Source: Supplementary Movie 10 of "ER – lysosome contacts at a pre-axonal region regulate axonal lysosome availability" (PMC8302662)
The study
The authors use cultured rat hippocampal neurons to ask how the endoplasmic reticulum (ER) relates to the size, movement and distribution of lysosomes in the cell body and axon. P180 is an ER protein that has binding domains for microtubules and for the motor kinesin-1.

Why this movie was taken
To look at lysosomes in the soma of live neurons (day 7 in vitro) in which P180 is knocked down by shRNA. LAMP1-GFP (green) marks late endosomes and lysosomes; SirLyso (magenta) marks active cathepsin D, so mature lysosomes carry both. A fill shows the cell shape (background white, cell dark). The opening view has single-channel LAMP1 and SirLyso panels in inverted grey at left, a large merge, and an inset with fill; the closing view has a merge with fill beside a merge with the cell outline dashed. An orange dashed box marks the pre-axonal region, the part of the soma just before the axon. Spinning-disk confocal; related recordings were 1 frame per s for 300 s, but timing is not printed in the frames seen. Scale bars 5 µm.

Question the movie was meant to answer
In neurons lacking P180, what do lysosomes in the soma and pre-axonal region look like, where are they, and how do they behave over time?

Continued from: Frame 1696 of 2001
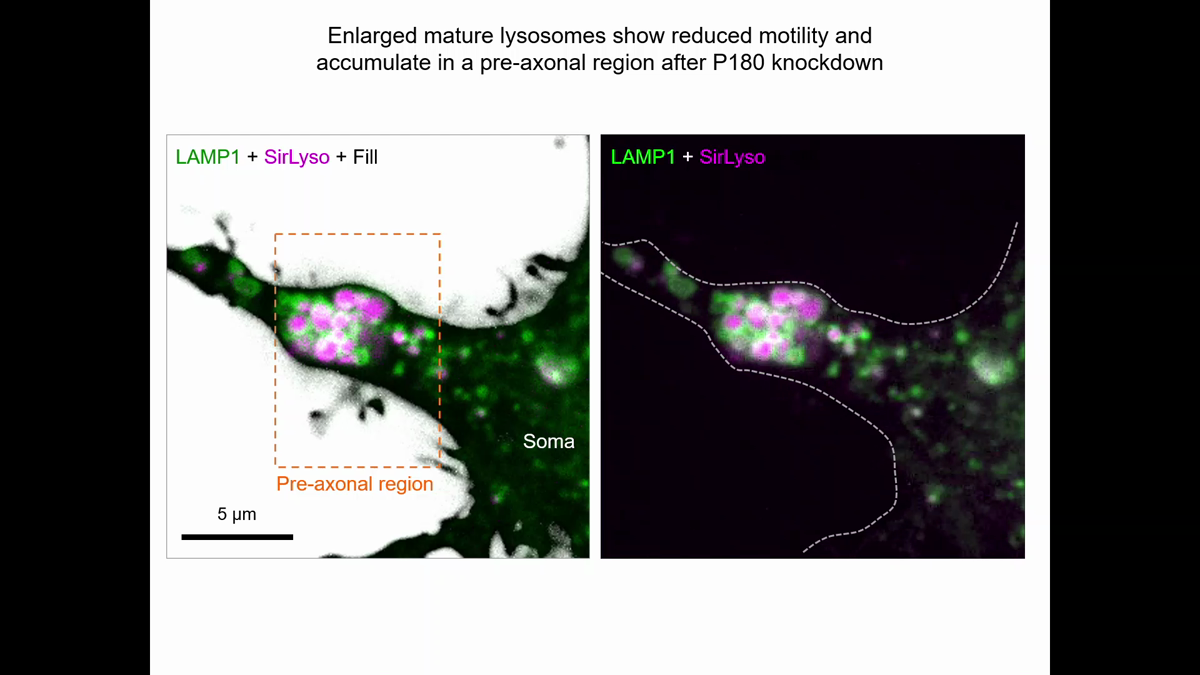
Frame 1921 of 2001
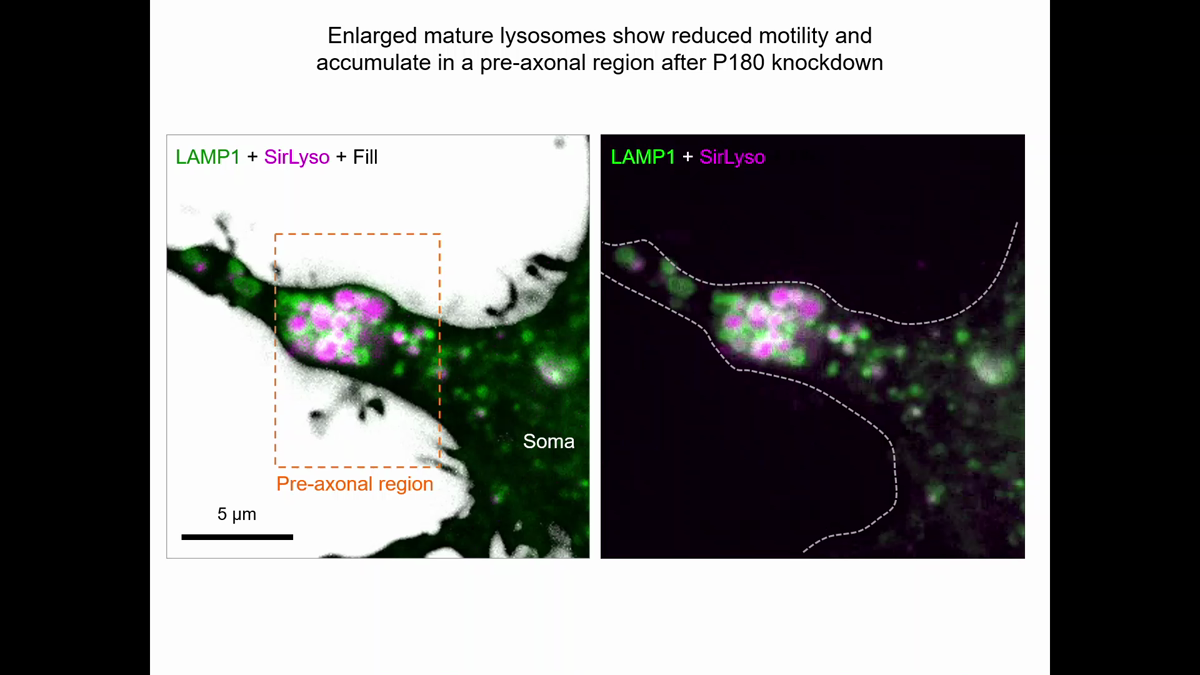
The second cell's ball of mature lysosomes stays locked in the pre-axonal neck to the end, with the same SirLyso-filled lumens beside the same neighbours and none lost to the axon or soma. The short chain trailing it and the large body deeper in the soma also stay put, and small LAMP1 carriers only jitter. Since large and small organelles are almost equally still, weak motor engagement or tethering fits, with packing adding to it in the ball, but a general loss of activity in this neuron could look the same. The ball's stillness alone therefore says little about selective arrest.

In the axon, the SirLyso-poor organelle and its LAMP1 neighbour remain separate bodies in contact, which argues for apposition rather than fusion. The pair farther along drifts back by about 0.1 µm while these two do not, so the small movements here look like independent jitter rather than the whole axon sliding.

Across both cells, the movie supports accumulation and low motility of enlarged mature lysosomes before the axon. Without a control cell here, it cannot show that P180 loss causes them, or whether enlargement precedes arrest.

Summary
In neurons, kinesins carry lysosomes along microtubules into the axon, and contact with ER tubules promotes fission of endolysosomal membranes. P180 binds both microtubules and kinesin-1, so its loss could impair either step. Real times are not printed, so I give frame numbers. Each cell runs for about 900 frames (41-937 and 1017-1917) between still images.

In the first knockdown neuron, mature lysosomes crowd the pre-axonal neck. Those at its base, some about 1 µm wide, show LAMP1 membrane around SirLyso-filled lumens and keep their neighbours throughout. Small organelles still travel. One SirLyso-positive lysosome, about 0.5 µm wide, separates at the axonal end of the neck, pauses, and runs out along the axon by about frame 285. From about frame 660, a SirLyso-positive lysosome comes back along the axon, reverses near the neck and then shuttles, while a LAMP1-rich, SirLyso-poor carrier returns into the cluster by about frame 850.

In what appears to be a second neuron, mature lysosomes form a ball about 5 µm long that nearly fills the neck. They neither exchange neighbours nor leave, and the small organelles behind them barely move either. Weak motor engagement, tethering, packing or a generally inactive cell could all contribute.

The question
The movie answers this partly. Its description of the knockdown state is clear: many mature lysosomes are about 1 µm wide, still bind SirLyso, and gather before the axon (frames 1 and 976). The large ones hold position, as comparing frames 41, 521 and 936 shows for the first cell, and frames 1017, 1456 and 1921 for the second. No large lysosome is seen leaving either cluster for the axon. The block is not absolute, because one small mature lysosome enters the axon between about frames 229 and 285. If these runs lasted 300 s like related recordings, its fastest stretch was roughly 0.7 µm per second, a motor-like speed.

"Reduced" motility and "enlarged" size need a control, which is absent here. In another movie of this study, the soma of a control neuron holds many small, dispersed lysosomes that lose most of their starting arrangement, whereas the first knockdown soma keeps much of its own. This supports the claim, but it is one control cell with unprinted timing, and a neuron with disrupted ER tubules also rearranges strongly by the same comparison. Two knockdown cells cannot show that P180 loss is the cause, or whether enlargement precedes arrest.

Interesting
1. In the first cell, a small lysosome parts from a larger mature one at the neck and only then enters the axon, leaving a thin LAMP1 process pointing after it. I am confident of the separation and the outward run, but not that it was fission rather than two touching lysosomes parting. If it was fission, size reduction may license entry. Photoconverting one neck lysosome, with an ER marker, would test this.

2. Lysosomes in the second cell's ball keep their neighbours to the end, but so do small carriers throughout that soma. I am confident of the stability but not the cause. Recording mitochondria or other cargo in the same cell would show whether it is generally inactive; mild actin depolymerisation, or recruiting kinesin to lysosomes with an inducible dimeriser, would help separate tethering, jamming and weak motor engagement.

3. The axon beyond that ball holds large LAMP1-rich, SirLyso-poor organelles, one about 1 µm wide, so maturity may affect what is held as much as size. In day-7 rat hippocampal neurons, a preprint reports that the axon initial segment favours entry of less degradative lysosomal vesicles by the kinesin KIF1A (PMC13734103), so some of this sorting may not depend on P180. The SirLyso difference is fairly clear, but their origin is unknown. Photoactivating LAMP1 in the soma, with a pH sensor, would test it.

